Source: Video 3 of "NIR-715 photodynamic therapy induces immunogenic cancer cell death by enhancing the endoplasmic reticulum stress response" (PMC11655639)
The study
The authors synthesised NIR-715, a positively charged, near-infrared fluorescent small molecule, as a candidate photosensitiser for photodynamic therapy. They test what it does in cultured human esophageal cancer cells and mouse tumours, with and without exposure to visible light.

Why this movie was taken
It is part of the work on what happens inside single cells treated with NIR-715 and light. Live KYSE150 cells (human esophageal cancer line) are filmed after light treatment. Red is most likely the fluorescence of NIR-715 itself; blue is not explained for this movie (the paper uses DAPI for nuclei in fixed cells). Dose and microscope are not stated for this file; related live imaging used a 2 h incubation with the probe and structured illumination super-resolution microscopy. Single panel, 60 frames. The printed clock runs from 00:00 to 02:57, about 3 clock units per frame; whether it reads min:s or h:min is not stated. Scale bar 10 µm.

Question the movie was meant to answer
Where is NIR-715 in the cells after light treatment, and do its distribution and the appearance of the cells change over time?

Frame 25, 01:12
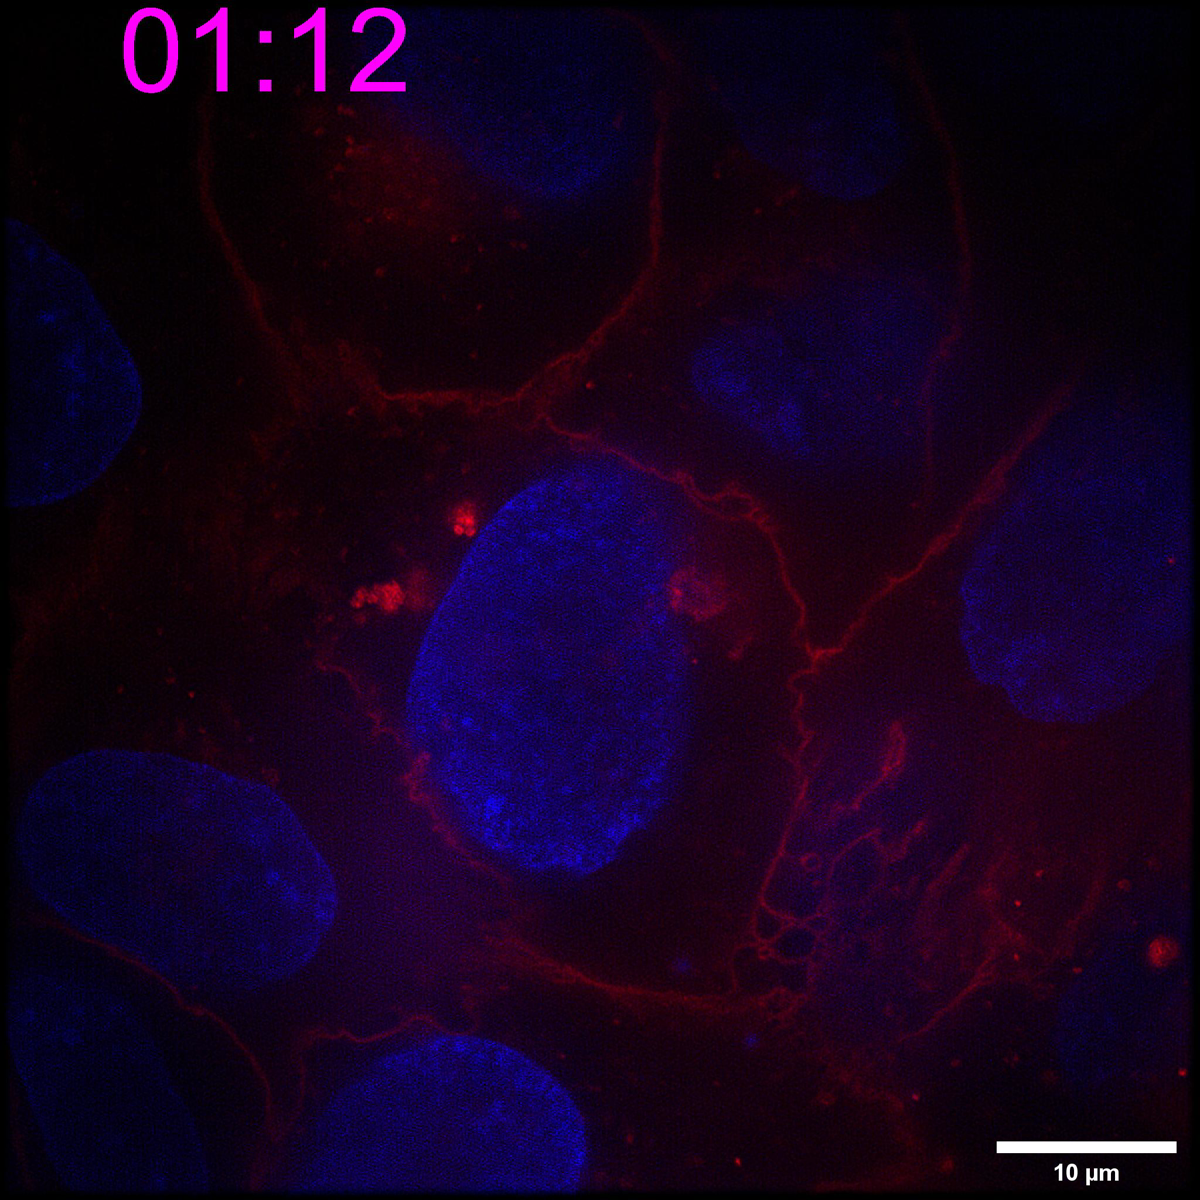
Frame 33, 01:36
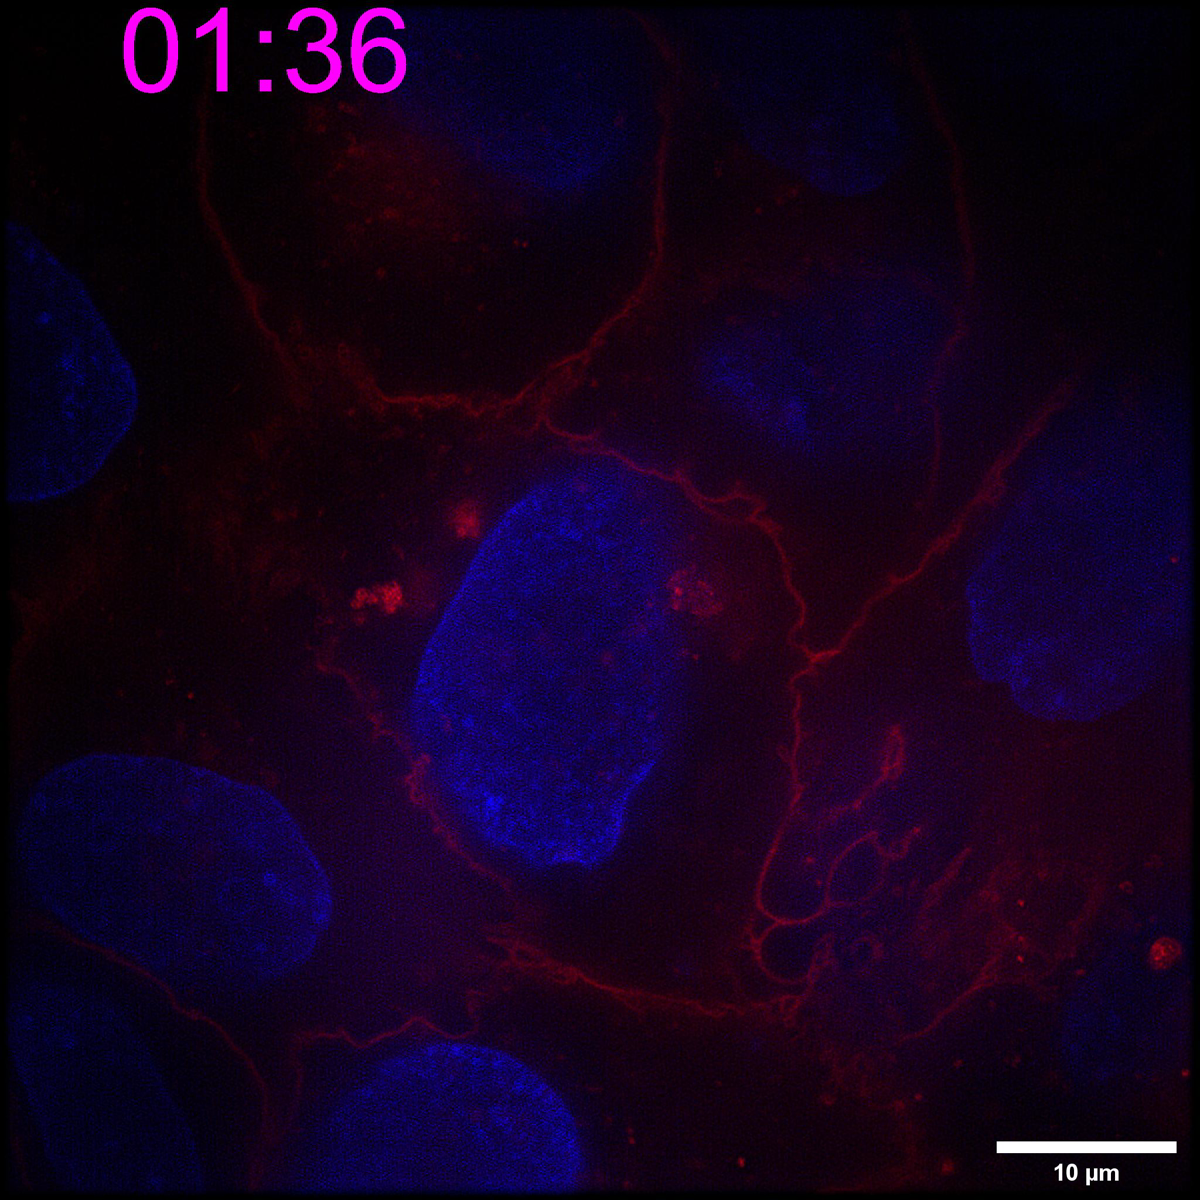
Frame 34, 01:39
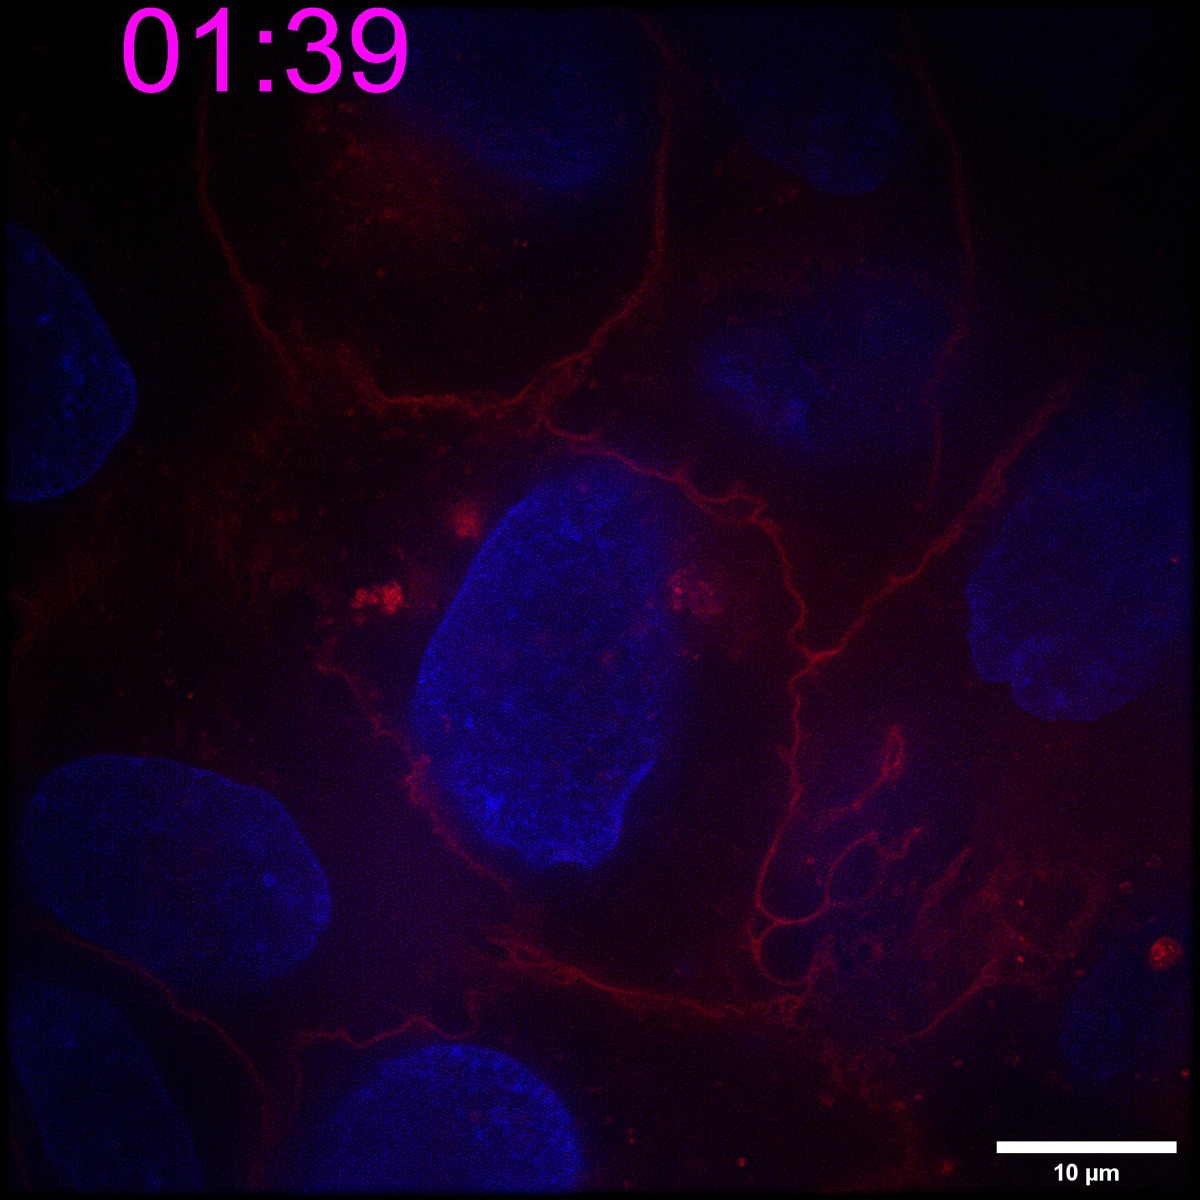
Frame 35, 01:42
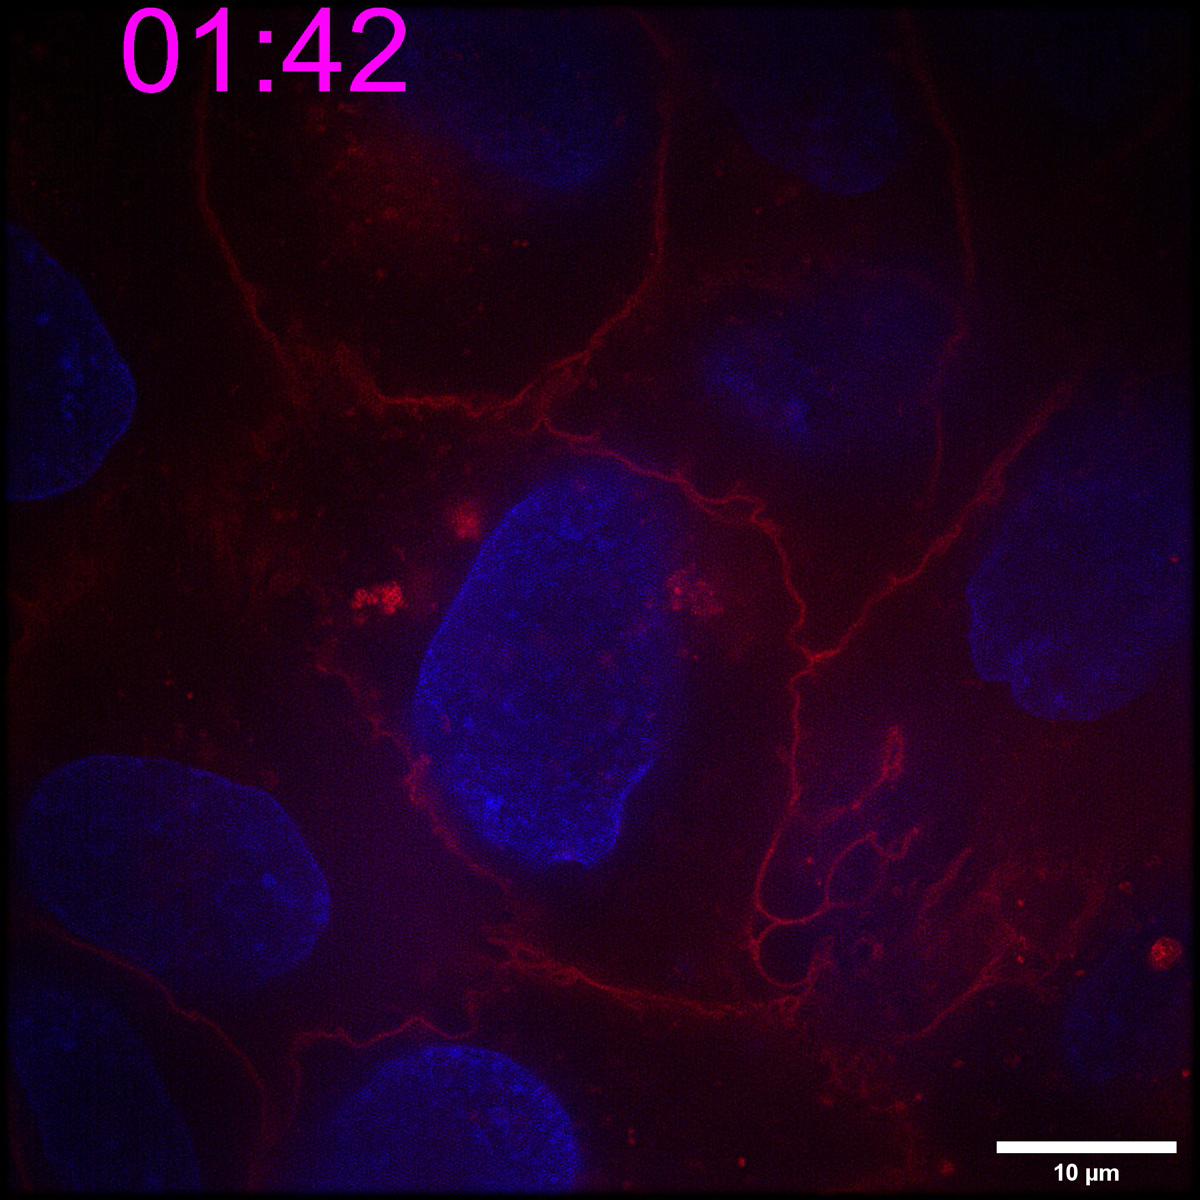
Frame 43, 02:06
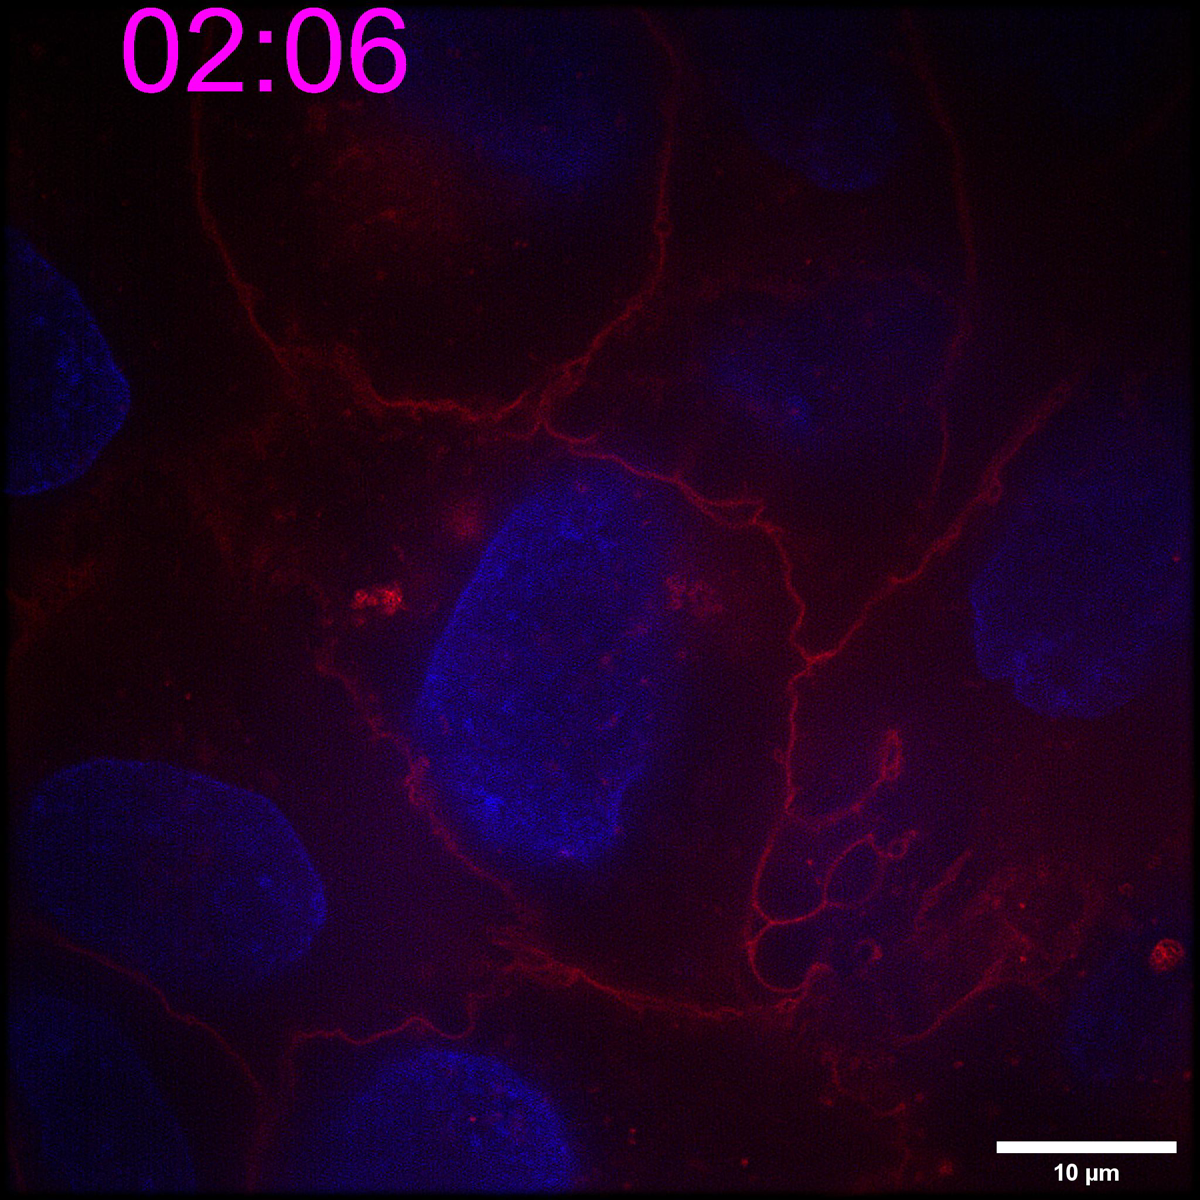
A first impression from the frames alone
A connected foam of dye-lined compartments forms or comes into view, then coarsens and persists without retracting. Seen: a fuzzy patch with crinkled border resolves from about 01:03 into closed loops joined by thin strands. Small loops disappear by about 01:24-01:36, the lowest compartment widens, and the connected arcs keep their arrangement to the end. Known: ordinary blebs are usually separate bulges that swell and retract. Inference: linked walls and small-to-large coarsening look more like fluid blisters between peeling membranes, or a slack folded surface, than cycling blebs. A section moving through fixed folds could reproduce much of it.

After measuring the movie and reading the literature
Lobed cell contact comes into view, then stays
At one border between two dye-treated, illuminated cancer cells, linked rounded dye-lined compartments come into view within about half a minute and then stay, but the movie cannot tell whether they formed then or were uncovered by a shift in the plane being imaged, and they do not coarsen as a group.

Whether the linked loops formed during the movie or were uncovered by a moving plane cannot be settled: there is no z-stack, no one-cell label, no medium dye and no untreated control. What follows concerns one contact in one movie.

What is seen. Until frame 19 the patch is speckled membrane viewed face-on. Dark holes appear at 20-22, sharp linked loops by 23-25, and the main arcs stay to frame 60. Of five loops followed by position, one grows (1.86 to 5.92 um2, then opens), two shrink and two keep their size. The first reader's sequence is therefore there, but 'coarsening' describes three loops of five.

Why the plane matters. Both blue dots near the loops widen and fade in the same frames, and the central nuclear section shrinks. Speckle, small holes, then larger rings is what a plane climbing into domes would show; about 1.1 um of shift would suffice (calculation). Against this, none of six nuclei follows the loop surge by the lag measure, several red puncta stay sharp, part of the dots' fading may be bleaching, and the left loop goes on shrinking after the plane seems to settle. A local shift with some real swelling is my best reading, at about even odds; swelling alone comes next.

What the loops are. The upper wall and the arc between lobes are as bright as the contact just above, as two apposed membranes would be. But remote two-cell contacts are as dim as the right loop, so brightness is no reliable membrane count. Blebs or lobes are favoured slightly over fluid pockets; the dark lower compartment keeps pockets possible. Lack of retraction does not argue strongly against blebs: end-stage blebbing with cessation of movement has been described in histone-injured endothelial cells.

Repeats. Video 2 has loops at one contact and one ring cluster whose largest ring grows 0.35 to 1.31 um2. About ten of fourteen puncta there change little in width, so real growth is likely in that cluster, though its nucleus section shrinks too. It may be an intracellular structure, not a contact.

Print. The source paper boxes and enlarges this contact in Fig. 4E and calls it blebbing and bursting. Blisters that coarsen at adhesions are known in osmotically shocked vesicles. What is left as new is small: the loop-by-loop sequence, and a caution that focus changed between the paper's time points. Cause, filling and light dependence are untested.

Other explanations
1. Real fast swelling of blebs or lobes through a nearly fixed plane, about 30%. FOR: surge confined to this patch and the contact just above; sharp puncta; Video 2 cluster's largest ring grows 0.35 to 1.31 um2 (f41-77) while about 10 of 14 puncta change little in width. AGAINST: 2 of 2 nearby dots defocus at once.
2. Fluid blisters between peeling membranes, with exchange or merging, about 15%. FOR: 1 loop grows while 2 shrink; lower compartment is darkest in red at f28 (23.6 against 32.9 in adjacent central cytosol); wall brightness cannot exclude single membranes for the right loop. AGAINST: 2 of 5 loops static; upper and interlobe walls bright; haze confounds interior level.
3. Uniform stage drift through a static fold, about 5%. AGAINST: uneven focus change.
4. Noise, reconstruction pattern or splice, under 1%: arcs persist for more than 30 frames.

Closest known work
Nearest: PMC11655639 (source; opened, passages and figures): the same structure, boxed and called blebbing. Left as new: the 3 s sequence with 1 growing, 2 shrinking and 2 static loops, and the caution that focus changed.
PMC10656516 (opened, passages): osmotic shock opens blisters in vesicle adhesions that coarsen by collapse and fusion; similar look, but vesicles, controlled and imaged in 3D.
PMC12338662 (opened, passages): cationic histones cause blebbing and end-stage blebbing with cessation of movement in some endothelial cells; precedent for non-cycling blebs, different agent.
PMC8445475 (search abstract, not opened): theory of microlumen coarsening.
PMC9944300 (abstract): inverse blebs under pressure.
PMC6733836 (abstract): silver causes irreversible blebs.
PMC8425930 (abstract): light-activated oncosis by SIM; mitochondria, not contacts.

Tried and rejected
Uniform focus drift as sole cause: disfavoured. Nuclear texture as z-ruler: not decisive, match to frame 3 falls in all 7 nuclei to 0.21-0.53. Wall brightness as a count of membranes: does not hold, because remote contacts are as dim as the right loop; some remote traces wander and the lower-wall trace fails at f53-58. Middle loop first listed as 1.56 um2 at f23: position tracking shows that was the left loop, the middle was 1.86. Misplaced interior points redone in a check. First Video 2 puncta fits failed, redone with detected puncta: about 10 of 14 change little in width, a few blur strongly, and the nuclear section shrinks 129k to 99k px, so focus is not fully controlled there either. A check returned nothing.

